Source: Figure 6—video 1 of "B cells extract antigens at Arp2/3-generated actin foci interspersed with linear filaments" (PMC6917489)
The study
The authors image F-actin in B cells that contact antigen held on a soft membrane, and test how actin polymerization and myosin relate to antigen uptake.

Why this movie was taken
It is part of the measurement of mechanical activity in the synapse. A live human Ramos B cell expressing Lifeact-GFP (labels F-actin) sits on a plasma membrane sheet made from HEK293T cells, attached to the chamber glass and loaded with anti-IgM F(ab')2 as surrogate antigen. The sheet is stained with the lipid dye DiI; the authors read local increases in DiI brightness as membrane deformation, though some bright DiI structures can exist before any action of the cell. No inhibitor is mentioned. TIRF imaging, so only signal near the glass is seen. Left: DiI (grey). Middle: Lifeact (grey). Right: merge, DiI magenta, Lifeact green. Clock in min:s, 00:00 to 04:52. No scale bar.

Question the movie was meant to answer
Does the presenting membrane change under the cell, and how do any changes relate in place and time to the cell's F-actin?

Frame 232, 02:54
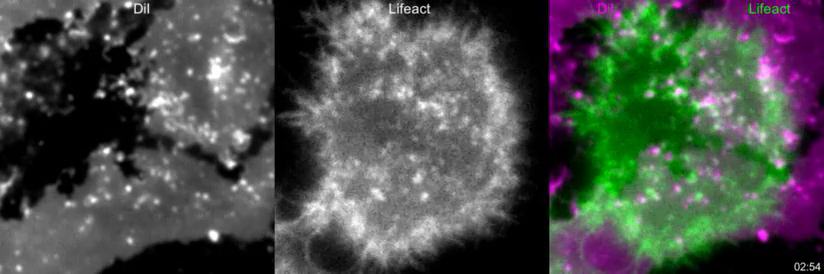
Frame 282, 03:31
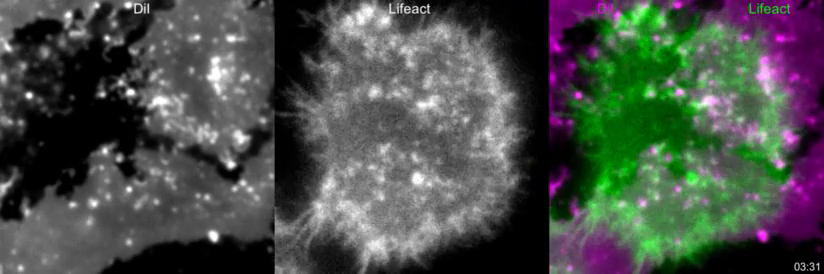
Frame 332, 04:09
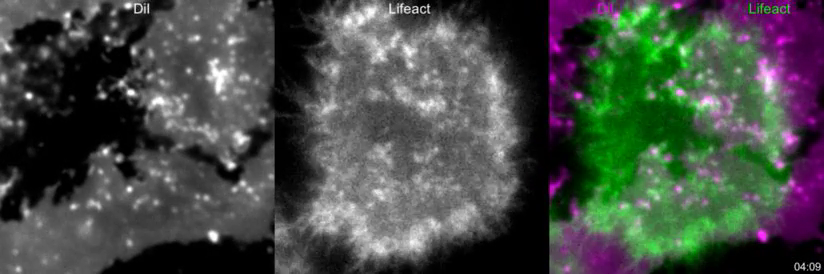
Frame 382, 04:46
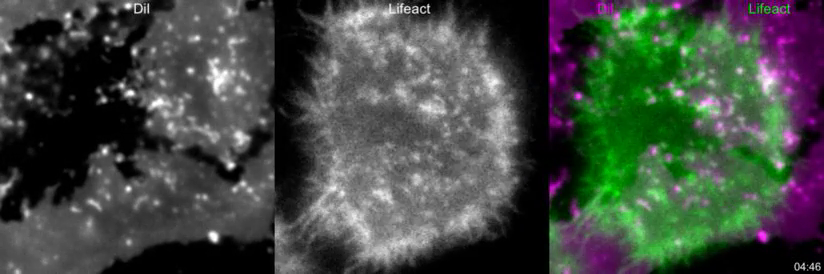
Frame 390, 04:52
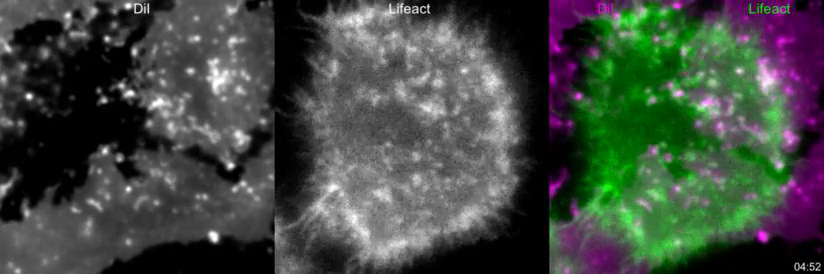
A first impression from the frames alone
Membrane signal drops under the strongest actin focus, gains a bright rim, and recovers more slowly than the actin. Seen, as measured in the notes: DiI falls to about half of the surrounding sheet while the focus grows. It stays low for about 20 s after the focus breaks up and largely refills by 04:46. The authors' readout counts DiI increases, so this opposite response would be missed. Inference: the focus pushes membrane aside, opens the torn edge, or lifts membrane out of the TIRF field. The slow recovery suggests membrane flowing or settling back. It happened once.

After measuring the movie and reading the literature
One brief membrane hole beside an actin focus
In one cell, a dim pit about 0.4 micrometres wide appeared in the antigen-bearing membrane under an unusually strong actin spot beside a tear, and it closed as a second actin spot formed in the same place, so what caused it is not known.

What cannot be decided comes first. This is one event in one cell, picked after the fact, with no measure of membrane height and no intervention, so its cause is untested.

B cells take antigen from another membrane by pulling, and in this assay pulling is read as brightening of a lipid dye in the antigen-bearing sheet. The first reader saw the reverse: dimming beneath the strongest actin focus, beside a notch, with a bright rim.

The event is real. After drift and bleaching correction a pit about 0.4 um wide fell from 0.91 to 0.47 of the surrounding sheet between 173 and 226 s, stayed low to about 244 s and was back to 0.86-0.91 by 268-280 s. It was partly separated from the notch. Its focus is the strongest of 107 in the movie, and the pit is the deepest reversible dip of 53 lower-edge sites.

The story of push and slow settling is weaker. A second focus, missed by the reader, formed at the same spot while the pit refilled, and an earlier one at 71 s went with raised dye. Three foci in one place gave a rise, a pit and a refill. What follows actin is the rim (r=0.88), the authors' ordinary pulling signal. While the focus grew, membrane beside the pit gained more than the pit lost, which fits sideways transfer better than lifting out of the field; but later the rim fell without the pit refilling, and then both rose together. That fits neither a simple push nor a simple pull.

Nor is it general. Edge foci are followed by deep falls no more than chance in the DMSO (5 of 30) and SMIFH2 (4 of 32) movies; CK666 has no edge foci. Against my reading, this movie shows an excess (22 of 42, 52% against 32%), in ragged sheet with moving tubules and repeated sites, and interior foci sit slightly above chance in all four movies. Depth does not scale with actin across edge sites (r=0.05). Sheet gaps grow in all four movies, but outside the cells as well, so cells need not be tearing them.

My reading (inference, about 40%) is a weak spot beside a tear opening briefly as the focus drew membrane into the rim. Coincidence (25%) and a podosome-like push (20%) remain. The nearest known result is depletion of bilayer-bound ligand under podosome cores, without bilayer rupture (PMC6800454). The source suggests that foci may both push and pull, but reports no dye loss, and Fig 6 boxes other sites. Scoring losses as well as gains near sheet edges, with a height-sensitive measurement, would decide.

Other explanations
1. Podosome-like push, the actin core shoving sheet sideways into a rim. For: growth in step; early pit loss matched or exceeded by collar gain; strongest focus; precedent PMC6800454; in this movie 22 of 42 edge foci (52%) are followed by a deep local fall against 32% of random edge points. Against: that excess sits largely in the ragged area where bright tubules move, foci recur at the same sites so are not independent, and it is absent in DMSO and SMIFH2; the deepest DiI comes as actin falls; the second focus (1.68) goes with refilling; an earlier focus at 71 s (204/138) went with raised DiI. About 20%.
2. Sheet lifted out of the evanescent field. For: foci pull. Against: no net DiI loss while the focus grew, and invagination is read as a rise here; height not measured. About 10%.
3. Coincidental edge movement or sheet relaxation. For: 22 in-cell reversible dip sites in this movie, many in low actin; gaps open in actin-poor places (SMIFH2) and outside cells; dip depth does not scale with actin over 53 edge sites, r=0.05. Against: on the lower edge this dip is twice the next. About 25%.
4. Artefact. Drift and bleaching corrected; green bleed-through would raise DiI; black-level clipping could deepen the dip but not refill it. About 5%.

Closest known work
PMC6800454 (opened), nearest: podosome actin cores on supported bilayers deplete bilayer-tethered RGD, more actin giving more depletion (r=0.657, 161 podosomes), attributed to pushing. Same: actin core over a fluorescence dip on a glass-supported membrane. Different: fibroblast integrin podosomes, ligand not lipid, bilayer stated not to rupture. What is left as new: one lipid-dye pit, at a torn edge, under a B-cell focus, cause unknown.
PMC6599028 (opened): B-cell invadosome-like actin patches penetrate antigen gels. Same: foci that may push. Different: gel, no lipid.
PMC6917489 (source, opened): proposes push and pull, reports only DiI gains.
PMC12107191 (opened): antigen mobility and force; no sheet-hole passage returned.
Natkanski et al. 2013, cited by the source for the assay: not found, not read.

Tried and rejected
(a) Focus-centred mean DiI change, 421 foci in four movies: group medians +0.01 to +0.11, falls >0.2 no commoner than null apart from 0.02 v 0.01 in DMSO interior. Blunt: it scored this very event only -0.10.
(b) Deepest fall within 5 px over 45 s, more sensitive: edge foci main 22/42 (0.52 v 0.32 null), DMSO 5/30 (0.17 v 0.18), SMIFH2 4/32 (0.12 v 0.12). Interior foci slightly above null in all four: 10/79 (0.13 v 0.08), 10/118 (0.08 v 0.03), 14/85 (0.16 v 0.11), 5/80 (0.06 v 0.04). So a weak tendency to nearby falls cannot be excluded; moving bright structures leave falls behind them, foci are not independent, and the event was not among the five deepest listed, so I could not confirm that this test picks it out.
(c) Edge-site scan, which does find the event: no trend with actin, r=0.05.
(d) Pre-opening actin percentile against edge controls: 0.75 in the main movie (clustered pixels, against my reading), 0.44, 0.50, 0.42 in the others. In DMSO some 'opened' pixels are interior dimming, not gaps, and that movie drifts up to 11.7 px, so its value is weak.
(e) A loss to 0.72 at 95 s without strong actin is not used as refutation: it was then the notch itself.
(f) Earlier thought that cells tear their sheets: dropped, because gaps grow outside cells too.

